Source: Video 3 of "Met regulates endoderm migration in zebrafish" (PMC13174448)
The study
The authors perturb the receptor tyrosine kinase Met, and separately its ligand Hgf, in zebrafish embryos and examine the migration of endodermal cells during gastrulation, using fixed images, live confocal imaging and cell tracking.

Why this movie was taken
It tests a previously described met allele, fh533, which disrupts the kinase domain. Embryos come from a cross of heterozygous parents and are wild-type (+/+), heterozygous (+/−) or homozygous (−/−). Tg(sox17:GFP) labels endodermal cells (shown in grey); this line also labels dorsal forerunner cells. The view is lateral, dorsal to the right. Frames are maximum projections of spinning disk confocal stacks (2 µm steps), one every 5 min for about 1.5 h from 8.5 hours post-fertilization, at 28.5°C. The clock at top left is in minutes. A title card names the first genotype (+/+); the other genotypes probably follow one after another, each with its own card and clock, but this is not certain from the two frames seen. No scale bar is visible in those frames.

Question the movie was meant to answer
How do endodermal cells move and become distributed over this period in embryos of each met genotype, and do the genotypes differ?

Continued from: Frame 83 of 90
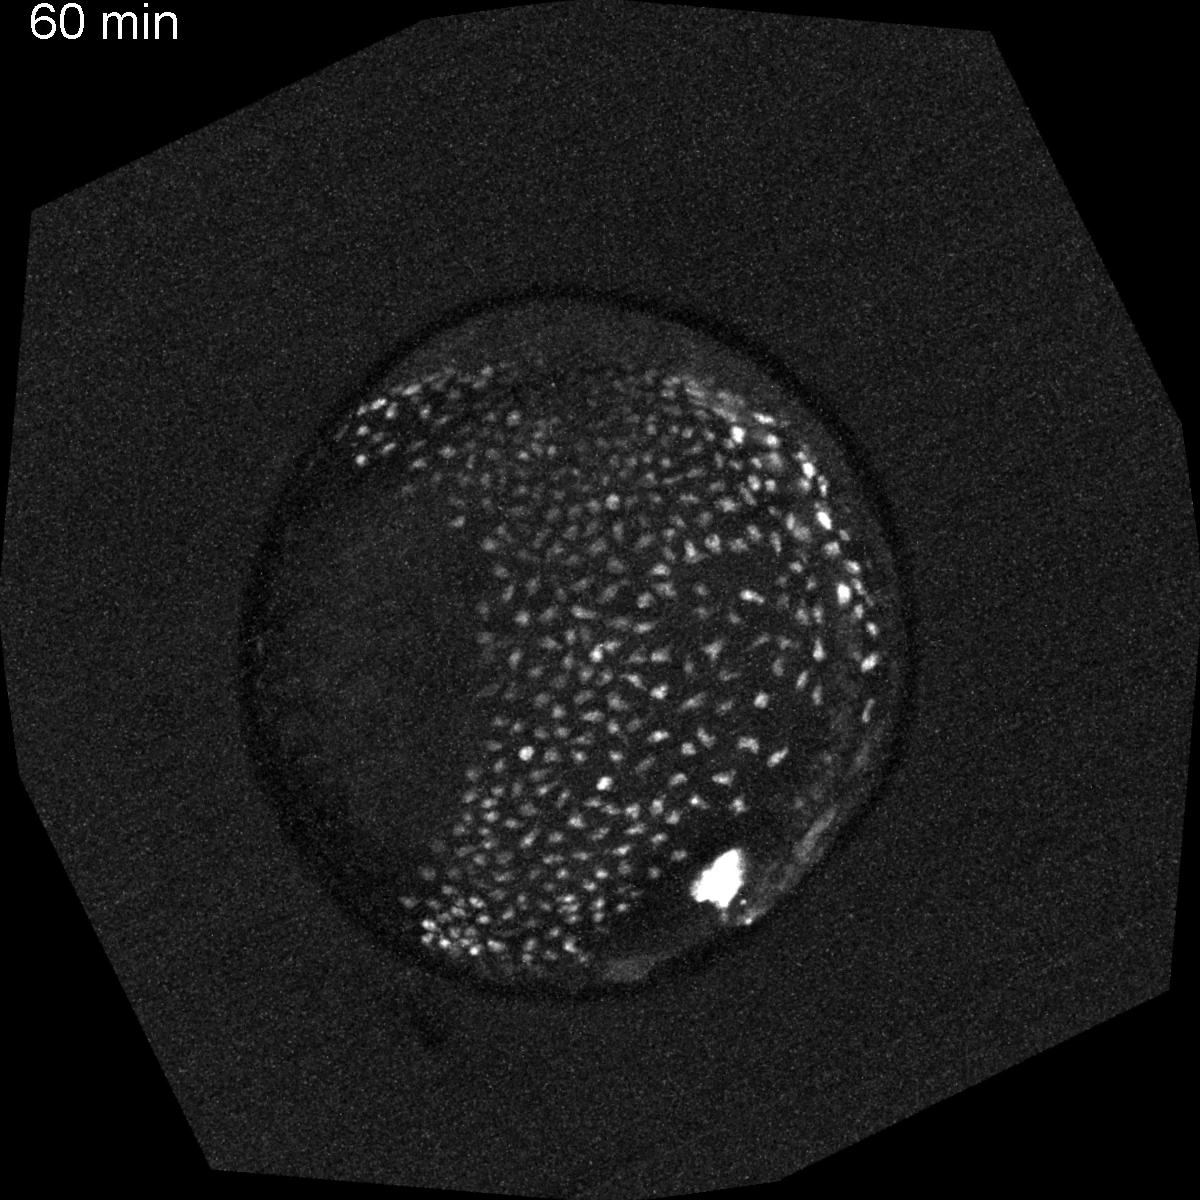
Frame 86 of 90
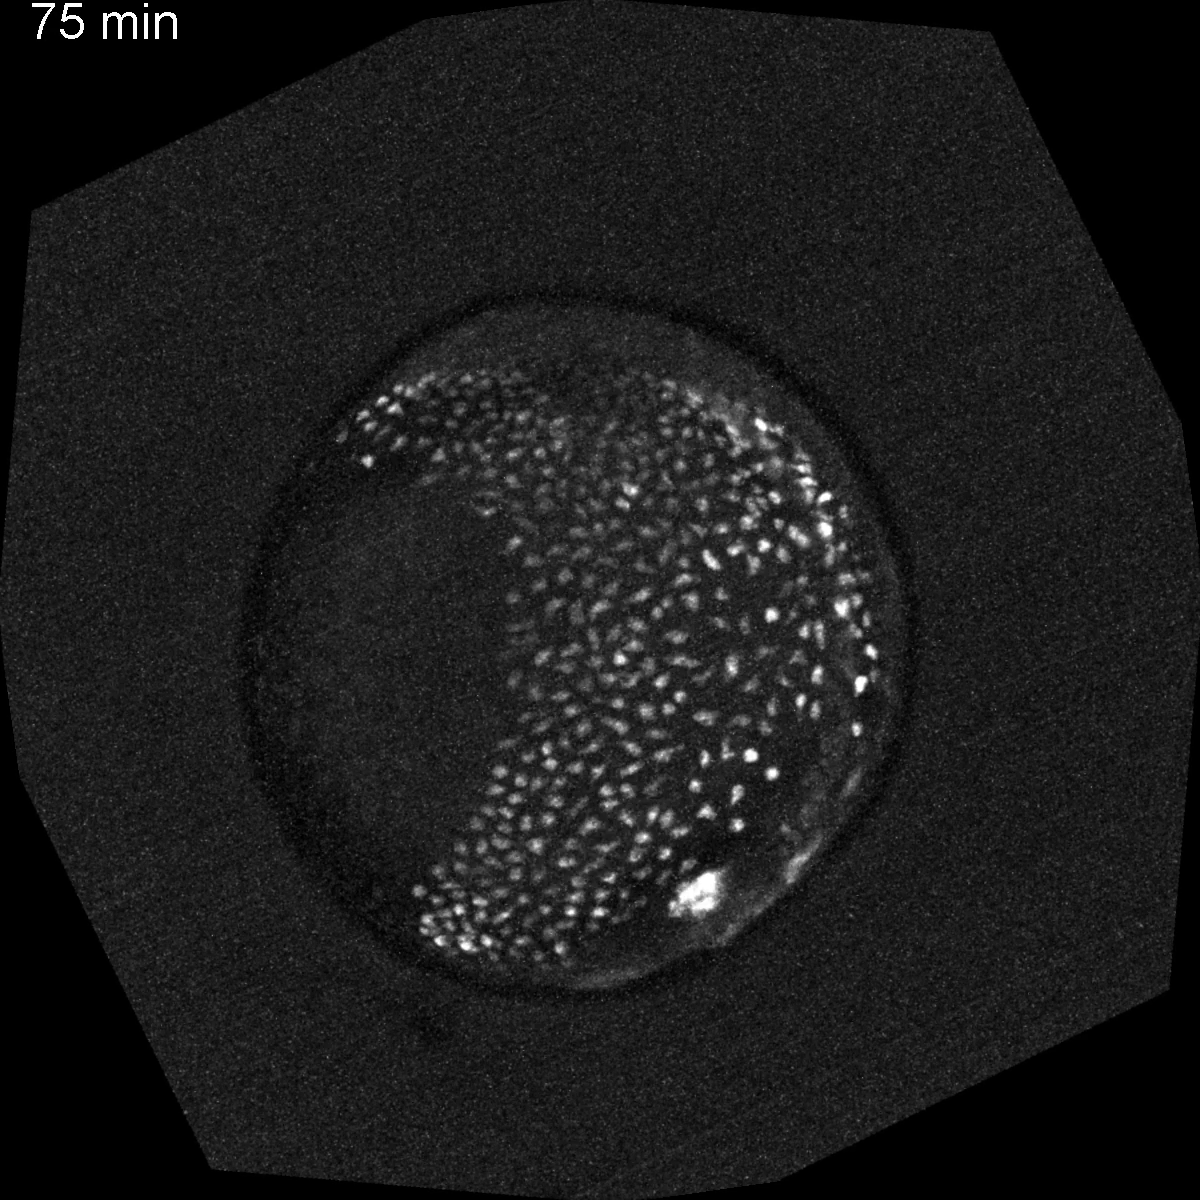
The homozygote's endodermal cells keep converging at an undiminished pace: in 15 minutes the mid-lateral front advances by about 5% of the embryo's diameter, again roughly 2–2.5 µm/min with the assumed size. The dorsal-vegetal edge makes no matching dorsal advance and still drifts slightly vegetally, so the band narrows and its cells crowd. Many mid-lateral cells are again elongated in parallel, pointing dorsally and toward the animal pole, which suggests that alignment fluctuates rather than being lost. The anterior stream and ventral arm keep their tips almost in place.

Three bright, round cells in the lateral field each become a close pair between 65 and 70 minutes, and the daughters separate slightly by 75. This sequence strongly supports division, so cells without intact zygotic Met still proliferate during migration. Two more cells near the dorsal-vegetal edge have rounded up without splitting.

The presumed forerunner cluster moves vegetally by about 4% of the diameter and becomes dimmer and granular, perhaps as it moves deeper or rearranges.

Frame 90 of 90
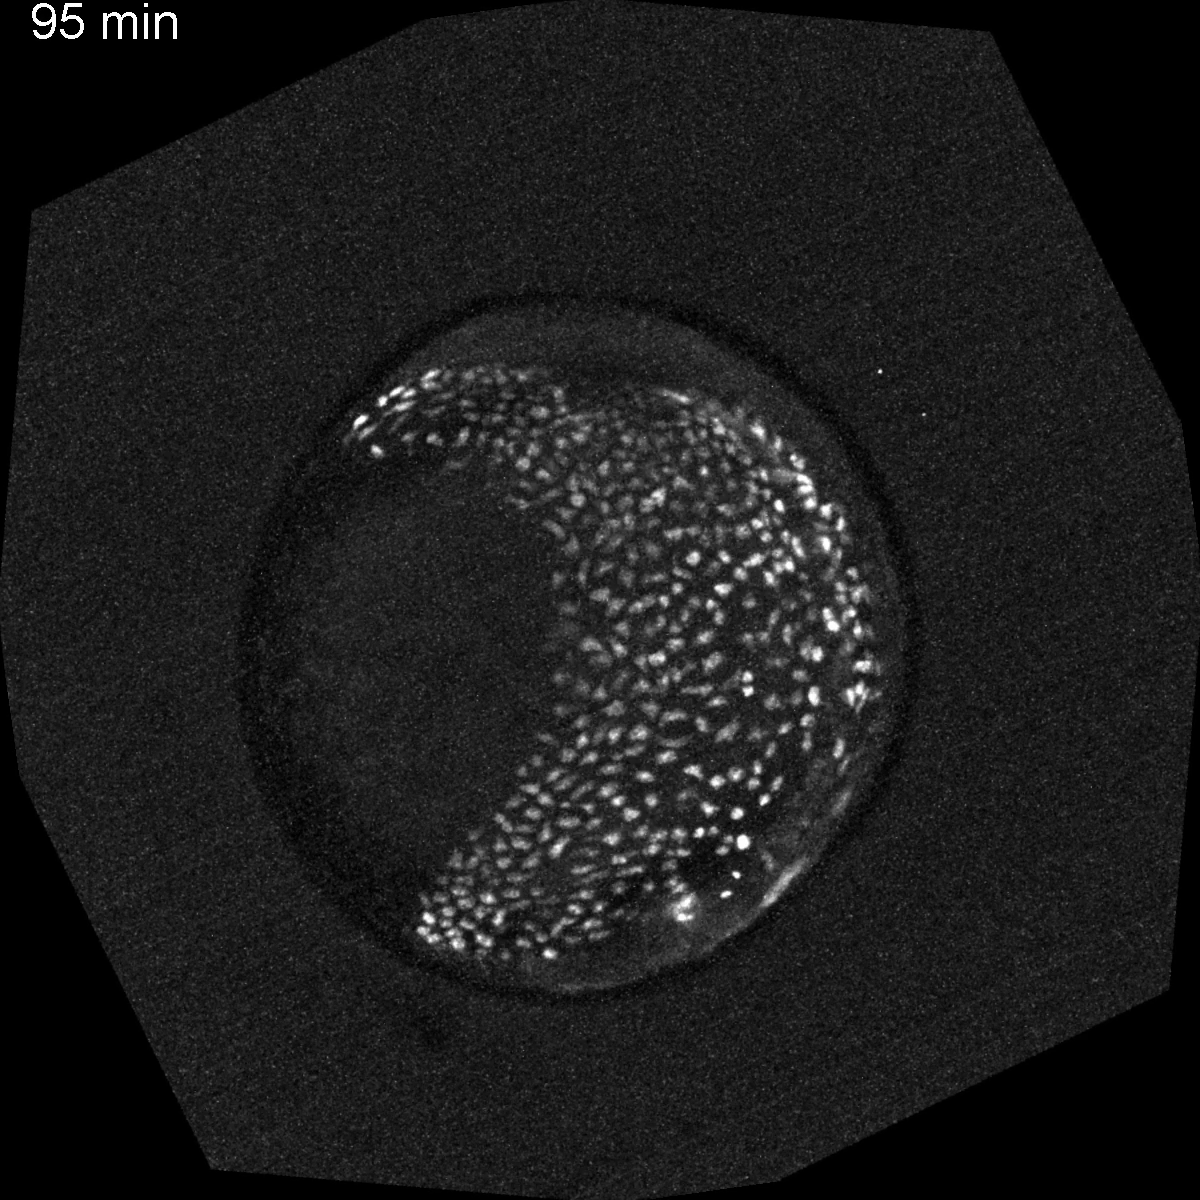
The homozygote's endodermal cells converge dorsally right to the end at 95 minutes: the mid-lateral front advances by about 7% of the embryo's diameter in 20 minutes, roughly 2.5 µm/min with the assumed size. The dorsal border stays nearly fixed, so the band narrows by about an eighth and its cells crowd together, while those near the axis keep flowing vegetally. Anterior cells become thin and parallel, as in the heterozygote, without advancing their stream's tip.

Several dorsal-lateral cells round up and brighten by 85 minutes; three become pairs by 90 and a fourth by 95, so division continues.

The presumed forerunner cluster dims sharply and shrinks to a diffuse remnant, probably moving deeper or around the vegetal side. Small bright bodies appear just dorsal to it, perhaps separated forerunners, endoderm or dying cells.

This embryo ends with a crescent and an anterior stream, but its band spans nearly half the embryo's diameter, against about a quarter in the other two. Its front is still far behind the wild type's, by about as much as at 0 minutes, so the lag was there from the start and has not grown. Convergence therefore shows no strict need for intact zygotic Met. Residual fh533 activity, compensation or persisting maternal Met remain possible, and subtle defects would need tracking in more embryos.

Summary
Sparse, separate endodermal cells gather toward the dorsal axis during late gastrulation, probably by crawling and being carried by converging mesoderm. At 8.5 hours (0 min) each embryo's sox17:GFP cells had already dispersed from the margin. Over 95 minutes the lateral front moved dorsally at mostly 1.5–2.5 µm/min, if the embryo is 0.7 mm across, while cells near the dorsal border moved several times more slowly in that direction. Trailing cells therefore caught up and a broad field became a crowded crescent. Many cells elongated along their path, though in the homozygote this alignment fluctuated between 45 and 75 minutes. Anterior cells formed a separate, thin stream running ventrally.

The wild type was converging from the start. The heterozygote's mid-lateral cells wandered slowly for about 25 minutes, then straightened their paths and sped up to about the wild-type pace after 45. The homozygote converged throughout, and from about 25 minutes its dorsal cells also flowed vegetally at nearly 1 µm/min, lengthening the tissue along the axis. Its rounded cells became pairs at about 20–45, 65–70 and 80–95 minutes, indicating division. Its presumed forerunner cluster moved vegetally and faded, as expected if it followed the margin. No embryo had stopped converging when its sequence ended.

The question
The movie answers this partly. Endodermal cells of all three genotypes disperse, converge dorsally and form a crescent with an anterior stream (wild type, frames 11–30; heterozygote, 41–60; homozygote, 71–90). Allowing for curvature, all three fronts advance at about 0.4° of the embryo's circumference per minute in the last 50 minutes. Convergence therefore shows no strict need for intact zygotic Met.

The endpoints differ: the band spans about 23% of the diameter in the wild type, 26% in the heterozygote and 46% in the homozygote. The homozygote's front was about 25–30° behind the wild type's at both the start and the end, so this embryo lost no further ground while filmed. Stage, tilt or slower earlier migration could explain the gap. In another movie of the study, a wild-type hgfa sibling also began far ventrally and ended with a broad band, so stage or tilt is enough. By contrast, the embryo treated with a Met inhibitor in a third movie converged at roughly two thirds of its vehicle control's speed, while this homozygote was as fast as its wild type. One embryo per genotype cannot exclude a small effect. Residual fh533 activity or compensation remains possible; maternal Met is less likely, because met transcript is near baseline at 6 hours and rises in the endoderm later (PMC13344959).

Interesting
1. Anterior cells become thin and parallel while their stream's tip stalls (frames 59 and 90). Neighbouring tissue may be stretching them, or they may be crawling against a barrier. The shape change is clear, its cause a guess. Imaging membranes and F-actin in endoderm beside labelled mesoderm, then transplanting cells with blocked Rac1, would test this.

2. In the heterozygote, dim cells ventral to the front travel dorsally at about 1–1.5 µm/min from the start (frames 41–50), while mid-lateral endoderm hardly moves, and later keep pace with the front (frames 50–60). A tissue flow that begins ventrally could carry both populations. The movement is fairly certain, but the dim cells' identity is unknown. Photoconverting them and tracking them with mesodermal nuclei would reveal their identity and how much of the motion is passive.

3. In the homozygote, several dorsal-lateral cells round up and divide between 85 and 95 minutes (frames 88–90). Division might be locally coordinated as cells crowd, but chance is quite possible. Pairing is convincing; clustering is weakly supported. A histone reporter and a cell-cycle sensor, with spatial statistics across many embryos, would test it.

